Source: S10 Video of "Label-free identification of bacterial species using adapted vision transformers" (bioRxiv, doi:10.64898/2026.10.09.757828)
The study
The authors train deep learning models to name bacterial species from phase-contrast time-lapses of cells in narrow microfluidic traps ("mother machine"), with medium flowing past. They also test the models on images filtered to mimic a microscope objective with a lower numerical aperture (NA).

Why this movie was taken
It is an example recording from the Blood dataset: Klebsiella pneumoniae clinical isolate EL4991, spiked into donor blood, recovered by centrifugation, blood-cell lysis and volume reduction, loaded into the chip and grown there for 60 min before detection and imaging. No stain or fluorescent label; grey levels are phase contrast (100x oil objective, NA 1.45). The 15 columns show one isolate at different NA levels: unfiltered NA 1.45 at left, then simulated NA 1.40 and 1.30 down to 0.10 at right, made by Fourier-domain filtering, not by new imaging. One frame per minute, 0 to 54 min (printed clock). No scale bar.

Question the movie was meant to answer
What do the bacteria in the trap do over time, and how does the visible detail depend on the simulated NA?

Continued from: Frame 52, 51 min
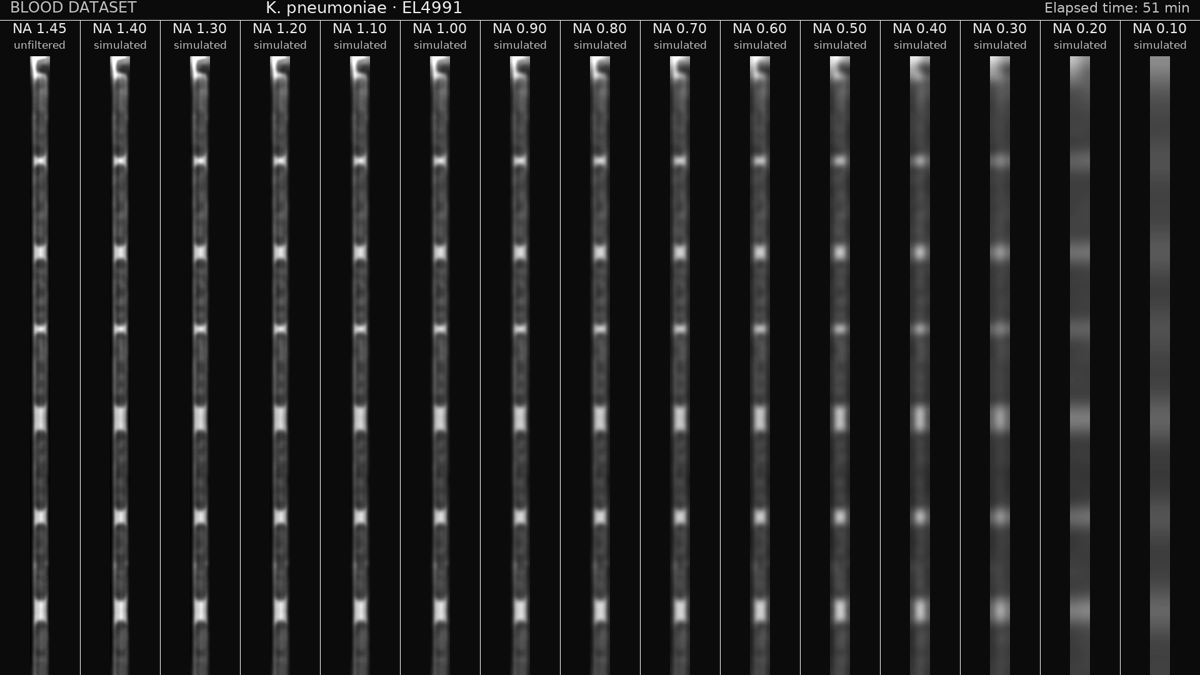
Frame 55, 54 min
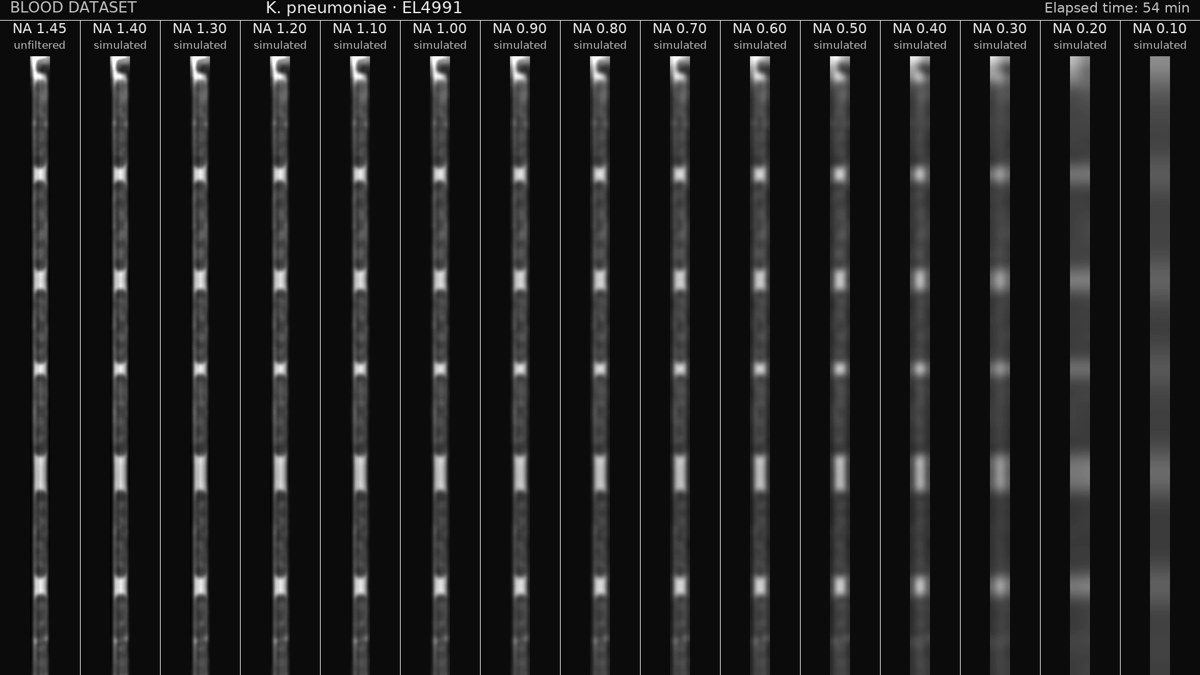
The file is still growing and has probably entered another round of septation. The mark in the outer rod born at 41 min persists at midcell and now has stronger, slightly tilted notches at the envelope, supporting an early septum about 13 min after birth. The innermost rod gains a faint midpoint mark about 11 min after birth, still provisional. Both have sisters of comparable length without a clear band.

The five rods still fully in view lengthen by about 7–13% in three minutes, with no separation and no sign of slowing. Movement is slow until 53 min, then roughly triples in the last minute as the lowest cell leaves view. Every gap widens, even the innermost, so growth supplies only about half the movement over these three minutes. Outflow probably draws on the whole file through leaky coupling.

The outer septum fades near NA 0.60–0.50, while the widened gaps show at 0.20 and the longest remains a vague brighter zone at 0.10.

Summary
*Klebsiella pneumoniae* cells recovered from blood grew and divided throughout the 54 min. Each rod lengthened with a doubling time of about 20–25 min and built a septum near midcell while still elongating. Where its start could be followed, septation took about 14–18 min from the first faint envelope notch, a fairly constant pace. The final split then took about one minute in all nine divisions seen, although new gaps opened less far near the inner end.

Four founders divided at about 7, 11, 14 and 17 min. The sixth and fifth cells left before their divisions could be followed. A second, staggered round separated rods at 34, 41, 43, 45 and 46 min, about 24–32 min after birth. New midcell marks at 51–54 min probably begin a third round.

Because the rods are confined in single file, elongation adds up along the trap and carries outer cells away. The innermost rod therefore stayed while its descendants moved outward. Brief jumps in nearly every minute when a cell left suggest that outflow sometimes helps. No lysis or slowing of growth was evident.

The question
The movie answers what the bacteria do clearly for this trap: they elongate, septate, separate and are displaced outward (0, 13, 25, 38 and 54 min).

It answers the NA question partly, because the limit depends on the structure. Faint early septa are lost near NA 0.60–0.50 (54 min), and mature septa remain faint at 0.40, with the latest leaving a trace at 0.30 (13 and 38 min). Fresh separations show at 0.30, sometimes faintly at 0.20, and established gaps persist at 0.20. At 0.10 individual rods are lost, leaving only vague bright zones.

These limits apply to simulated images of one isolate. They show which division stages remain visible, not whether species can be identified.

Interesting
1. Division length seems to rise. Rods in the second round were on average about one-eighth longer just before separating than the four founders were (compare 13 and 42 min). Most of this comes from the innermost lineage, where the gain was 20–25%; the second and third lineages gained only about 2–11%. Continued adaptation to rich medium after blood could explain it, as could position in the trap. Confidence is low to moderate with so few lineages. Test by tracking length and width for hours, with and without blood exposure.

2. In the first two founders' daughter pairs, the shorter sister divided 3–4 min later, after adding almost exactly the same length as its sister. That is what an adder predicts, as known in *E. coli* (PMC6890467). The third founder's shorter daughter nevertheless septated slightly ahead. Confidence is low to moderate. Test by plotting added length against birth length in many lineages, with labelled FtsZ.

3. Gaps stay open under growth, and new ones widen after separation. In the study's other movies, a second *K. pneumoniae* isolate in clear medium also keeps bright gaps, though narrower, whereas *E. coli* from blood and *E. cloacae* pack pole to pole. The chip alone therefore does not create the gaps, and capsule becomes a better guess, though the widest spaces here, several cell widths long, must be mostly medium. Exit-linked jumps suggest leaky fluid coupling, which fits a stop that lets medium past the innermost cell. The coupling is fairly well supported; a capsule role remains a guess. Test with capsule mutants, tracer beads and altered flow.

